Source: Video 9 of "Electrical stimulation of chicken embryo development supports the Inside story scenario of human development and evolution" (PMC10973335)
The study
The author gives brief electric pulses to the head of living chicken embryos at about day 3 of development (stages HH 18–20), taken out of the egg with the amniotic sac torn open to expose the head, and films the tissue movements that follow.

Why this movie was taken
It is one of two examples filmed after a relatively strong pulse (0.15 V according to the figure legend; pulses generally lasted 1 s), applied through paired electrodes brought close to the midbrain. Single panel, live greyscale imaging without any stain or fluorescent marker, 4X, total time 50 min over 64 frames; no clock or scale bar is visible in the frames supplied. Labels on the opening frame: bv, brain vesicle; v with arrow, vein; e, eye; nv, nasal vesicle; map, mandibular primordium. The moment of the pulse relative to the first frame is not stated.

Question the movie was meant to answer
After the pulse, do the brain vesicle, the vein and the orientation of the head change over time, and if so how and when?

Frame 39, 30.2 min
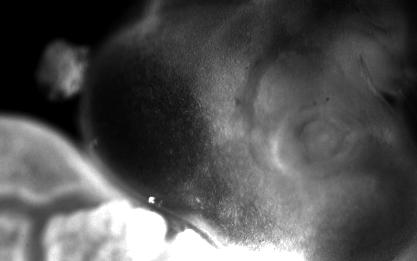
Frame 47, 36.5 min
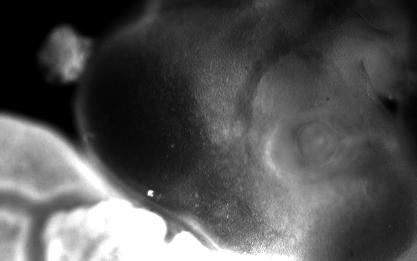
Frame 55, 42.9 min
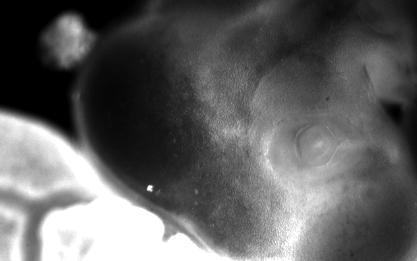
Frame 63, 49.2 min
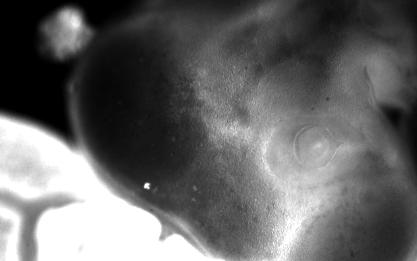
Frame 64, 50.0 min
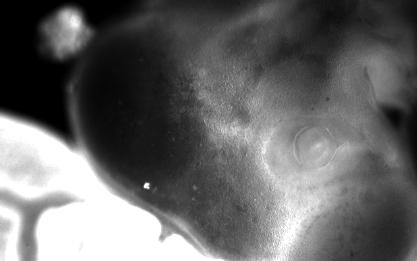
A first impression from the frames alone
A possible second abrupt step near 38-40 min, not marked in the background. Seen: between 38.1 and 39.7 min the lens outline sharpens, the membrane brightens clearly, the vein loses contrast, and the small mark on the vesicle wall jumps toward the clump. The bright speck and facial slit move only slightly. Earlier notes treat these as gradual or separate changes. Their coincidence suggests one event: refocus or lamp adjustment, handling, or a quick tilt of the embryo. It matters because the late vein fading is otherwise read as physiology.

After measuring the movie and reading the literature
No sudden late step; gradual backward head turn
In one film of a chick embryo head, what looked like a sudden jump near 38–40 minutes is part of a slow change lasting many minutes, in which the head turns back while brightness and the vein change smoothly; only a small speck on the edge hops.

The question was whether the stimulated chick head underwent one abrupt event near 38–40 min, which would undermine reading the late vein fading as physiology. What could not be tested comes first: no log, lamp record, depth stack or second view exists, so the cause of the brightness change remains inference.

Of the four changes the reader joined, one of four is abrupt, the speck on the vesicle rim. Of 30 step tests (ten traces, three transitions), one exceeds z 3: the dark vesicle interior at 49>50, by about one grey level. Membrane, lens and yolk brightness are already rising by frame 45 and go on to frame 64. Lens fine detail is flat (2.37, 2.36, 2.36), although the rim looks crisper by eye. Vein contrast declines through frames 44–61 (enlarged). The movie does hold a real step at 14>15 (z 7.1); the same measure gives at most z 2.3 in the claimed window. Gain, blur, shift and rotation steps injected at 49>50 were each found by one measure; smaller steps were not tested. The reader's sheet skips frame 50, doubling the apparent change.

What happens is slower. Rotation reverses near frame 31, is fastest at 47–48 and decays to the end, 5.9 degrees in all. The author already states that Video 9 shows forward and backward movement with a varying vein, unplotted.

Some measurements sit awkwardly with a perfectly smooth account. Step fits at 47>48 and 48>49 reach 6.0±1.4% and 4.6±1.6% for yolk, perhaps because the ramp is curved; vein contrast has z 4.8 at 47>48; tissue and vein-box breakpoints fall at frames 48–49; rotation dips for one frame at 49>50; and the clump slows, then speeds up again, across 48–51. These do not coincide at one transition, but a modest quickening over frames 43–50 is real.

Brightness change is uneven, partly because bright edges move. Smooth uneven change accompanies head movement cleanly in two of four testable movies, Videos 8 and 11; Video 12 is reframed. I infer changing angle and depth in the light; slow lamp or camera drift is not excluded.

The speck hops up, back and up at frames 47–50 and again at 53–54, while the rim edge stays put. It is probably debris, untested, and should not be used as a tissue landmark.

The vein warning survives in weaker form: its fading is not tied to a sudden refocus or handling of tested size, but overlaps changing light and angle, so contrast alone cannot prove constriction.

Verdict, for this one movie: gradual changes real, step not found, single-event reading not supported.

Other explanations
Refocus at f49–51: for, lens rim looks crisper by f52 than f46 by eye. Against, no fine-detail jump although 0.5 px blur is detectable. 3%. Slow depth drift is compatible with the main account.

Lamp or exposure step: for, many areas brighten and the dark vesicle shifts about 1 grey level at 49>50. Against, no step near 5% in whole-frame difference. 2%. Slow lamp or camera drift contributing to the ramp: not testable without a log, 20%.

Handling or second pulse at 38–40 min: for, the speck hops and the clump's speed changes at f48–51. Against, no jump in tissue displacement or rotation; Methods describe a single pulse with electrode removed in under 3 s. 3%.

Quick tilt of the embryo: for, rotation is fastest at f43–49. Against, rise and decay are spread over many frames and 49>50 is the slowest of its neighbours. Out-of-plane tilt not measurable. 4%.

Sampling of the contact sheet: frame 50 is skipped (38.1 to 39.7 min), so the pair seen by the first reader spans two intervals. 80% as a contributor to the impression; it does not explain the speck.

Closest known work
Nearest: PMC10973335 (opened; source). Same: retrograde turn and vein change in this very movie. Left as new: only the timing of the reversal and the finding that no step is present.
PMC5943362 (opened, keyword passages): thermal drift, uneven slides and 3D motion take live samples out of focus; cultured cells, no head turn.
PMC9674774 (opened, keyword only): no match for focus, illumination, retrograde or rotation.
PMC5472168 (abstract only): corrects shading and temporal intensity drift in time-lapse; same class of problem, not this case.

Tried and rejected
Phase-correlation vectors recovered only 0.21 of an injected 0.5 deg and were replaced by dense flow (0.495). Whole-frame difference is blind to 1 px blur (z 0.3) and 1 px shift (z 1.2), so it was used only for gain and gross steps; blur and shift were tested with fine detail and flow. First clump segmentation jumped between objects and was redone; its z values are ignored. Automatic speck picking locked on the yolk edge in many frames; only f47, f49, f50 and f51 are used, the rest by eye. Frames 1–8 repeat one labelled still and were excluded. Vein width could not be separated from contrast.

